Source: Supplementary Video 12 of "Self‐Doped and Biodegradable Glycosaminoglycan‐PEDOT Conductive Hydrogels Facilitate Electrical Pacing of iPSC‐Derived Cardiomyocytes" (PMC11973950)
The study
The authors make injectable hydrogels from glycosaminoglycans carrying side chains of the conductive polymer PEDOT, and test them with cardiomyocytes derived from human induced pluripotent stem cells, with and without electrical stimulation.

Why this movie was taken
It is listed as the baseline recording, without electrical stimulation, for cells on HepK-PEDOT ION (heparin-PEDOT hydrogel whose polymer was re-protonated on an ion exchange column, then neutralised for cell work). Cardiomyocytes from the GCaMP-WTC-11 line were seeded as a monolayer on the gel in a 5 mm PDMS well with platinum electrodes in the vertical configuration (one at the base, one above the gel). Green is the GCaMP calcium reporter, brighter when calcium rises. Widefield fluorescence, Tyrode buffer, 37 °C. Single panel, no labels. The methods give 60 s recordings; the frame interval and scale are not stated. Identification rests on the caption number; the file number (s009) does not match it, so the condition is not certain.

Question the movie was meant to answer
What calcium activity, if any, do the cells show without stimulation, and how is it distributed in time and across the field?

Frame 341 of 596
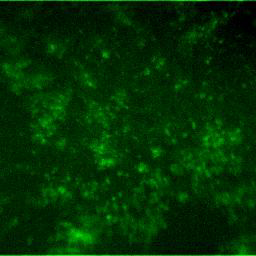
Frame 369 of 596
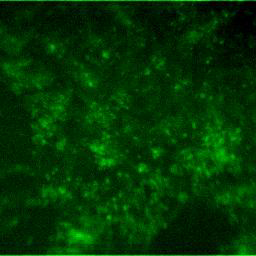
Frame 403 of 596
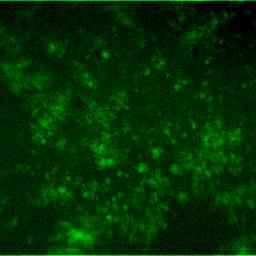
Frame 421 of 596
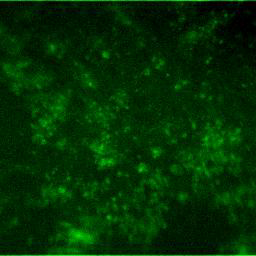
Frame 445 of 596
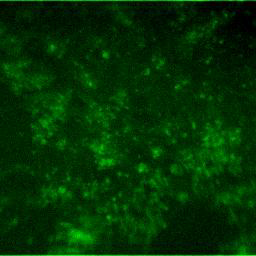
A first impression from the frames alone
Both pauses exceed the ongoing cycle by nearly the same amount, about 12 frames. Seen: reading beat times from the kymograph (about half a frame of error), the first pause is about 38 frames after a cycle of about 27, and the second is about 37 after a cycle of about 25. The excess is about 11.5 and 12 frames. Neither pause is two cycles, so one dropped beat does not explain them, and no shortening run of intervals precedes them as in a Wenckebach-type exit block. Inference: a hidden discharge about 12 frames after the last beat, just as the calcium transient ends, could have reset the pacemaker, which then ran one full cycle. That predicts an unpropagated event near frames 338 to 340 and 524 to 527. The sampled frames there look quiet, so the event would be very small or outside the field. With only two pauses, coincidence is possible.

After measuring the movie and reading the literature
Two heartbeat pauses of one and a half cycles
In one film, a sheet of human heart cells beating on its own paused twice for close to one and a half of its usual cycles and ran faster after each pause, but no hidden beat that could explain the pauses was found in the filmed area.

What decides the mechanism, a voltage map of the whole well or more pauses, cannot be had from this file. The intervals are clear; their cause is not.

The cells beat together about every 2.5 to 2.7 s and, in 2 of 22 intervals, paused. Sub-frame timing confirms the first reader: 38.31 and 36.63 frames, exceeding the preceding cycle by 11.25 and 11.71. Movie 11, paced at 1 Hz, shows 10.0 frames per beat, so a frame is 0.1 s. Neither pause is two cycles and no shortening run precedes either.

The equality depends on the reference. A reset predicts that the excess is taken over the next cycle: 13.44 and 12.66 frames. Against the mean of the neighbouring cycles the pauses are 1.475 and 1.499 cycles. The reader missed that the rhythm is faster after both pauses: 27.1 to 24.9, then 24.9 to 24.0 frames.

A hidden reset predicts an event some 12 frames after the last beat. None was found. The largest local calcium rise in each pause lies within the range of 19 ordinary cycles; planted events were caught three times in four at 15% of a local beat and 93% at 30%. Movement stayed at rest level. One block rose at about frame 340, near the predicted time, but by only 3.7 grey levels and within what ordinary cycles reach. The same field follows 1 s pacing, so a discharge 1.2 s after a beat should have spread if it entered this sheet. Post-pause transients are slightly long, weakly suggesting real rest. An off-field, confined or very small discharge remains possible.

A focus firing at half the visible period, with every second discharge getting out and twice only the third, fits the numbers well. But 19 averaged ordinary cycles show no significant mid-cycle event (p = 0.09; 5% events in every cycle caught 89% of the time), and the ratio was chosen afterwards. Irregular pacemaking is the simplest account (about 50%), though activation order barely changed, which does not favour a hand-over near the field.

The pattern recurred in 0 of 5 other movies. My earlier reading of Movie 6 was a threshold error and is withdrawn: 12 of 12 beats checked there are two-peaked.

The source paper shows only mean rates and transient timings for this experiment. Pauses over 3 s are known in rat monolayers, and resetting by applied stimuli in hiPSC-cardiomyocytes. This is a real, small irregularity in one recording whose mechanism stays untested.

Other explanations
1. A driver at half the visible period with 2:1 exit, twice 3:1 (about 20%). FOR: 2 ticks per cycle and 3 per pause give a fairly smooth series, 13.5, 12.8, 12.4 ... 12.5, 12.2, 12.0 frames. AGAINST: its mid-cycle sign is absent from the average of 19 ordinary cycles (largest block t 3.79, p = 0.09; whole field 0.042 +/- 0.039 grey level), where an event in every cycle planted at 5% of a local beat was caught 89% of the time, at 2% 32%. The later part of both pauses, including the expected second tick, shows nothing (largest z 3.2 and 3.2, smallest -3.0 and -3.2). Chosen post hoc; the same field follows 1 s pacing, so block must lie between an off-field focus and the sheet.
2. The reader's hidden reset (about 20%). FOR: the arithmetic; a stimulus can delay the next beat of hiPSC-cardiomyocytes (PMC12900431). AGAINST: local-rise statistic 2.75 and 2.32 against 1.79-3.77 in ordinary cycles; planted 24-px, 3-frame events caught 52% of the time at 10% of a local beat, 74% at 15%, 85% at 20%, 93% at 30%. Displacement stays near 0.05 px (second-largest tile up to about 0.15) against 0.3-0.4 (1.1-1.3) in a beat. The same sheet gives full transients every 10 frames when paced (amplitude 26.8 against about 28). Post-pause transients last 6.70 and 6.71 frames, against 6.49 and 6.36 predicted after one ordinary cycle of rest and 6.69 and 6.55 after the full rest (residual sd 0.08): weakly for real rest of the sheet. An off-field, confined or very small discharge is not excluded.
3. One dropped beat or Wenckebach exit block (under 5%): ratio not 2, no shortening run.
4. Acquisition artefact (about 2-5%): steady clock in the paced movie, no repeats. Whole-field dips at about frames 120-135 and 276-290 also occur in cell-free areas and do not coincide with the pauses.

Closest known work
Nearest, PMC4452796 (opened, passages): neonatal rat monolayers on glass and PDMS; counts pauses, defined as intervals over 3 s. Same: isolated pauses in spontaneous monolayers. Left as new: only that 2 pauses in one hiPSC sheet lie near 1.5 cycles, each followed by a faster rate.
PMC12900431 (opened, passages): phase response curves of hiPSC-cardiomyocyte spheroids under optogenetic stimuli; near the discontinuity a stimulus delays or triggers the next beat. Same: the reset proposed by the reader. Differs: applied stimuli, spheroids, no spontaneous pauses in the passages read.
PMC8802108 (opened, passages): counts intervals over 3 s as arrhythmic events in hPSC-cardiomyocytes with aminophylline and in controls. Differs: drug; no 1.5-cycle analysis seen.
PMC6773847, PMC10915086 (opened by keyword): nothing found on exit block or pause structure. PMC8178324, PMC5684290, PMC9541716 (abstracts in search only): beat variability and synchronisation.

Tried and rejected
Withdrawn from my first version: that 2 beats in Movie 6 lack the second peak and so show that extra beats do not reset the rhythm. Those two were threshold misses; 12 of 12 first beats checked have two peaks, so Movie 6 says nothing about resetting. Its second peak, about 0.4-0.5 s after the first, may be a second beat or a second hump.
Diastolic rise in 8-px blocks with detrending: maxima 4.05 and 4.27 in the pauses against 2.97-4.14 in ordinary cycles; nominally higher in both pauses, but more frames are tested there. One block reached z = 6.7 in pause 1, about 17 frames after the beat (about frame 340, near the reader's predicted time); its rise is 3.7 grey levels over its reference with no clear event in its trace, its sd was under-estimated, and ordinary cycles reach z of 5.1-10 by phase. With a floor on the sd neither pause stands out.
The restitution slope is weak (0.015) and confounded with drift. The raw registration of Movie 11 found no shift and r = 0.74; the band-passed one found 5 px.

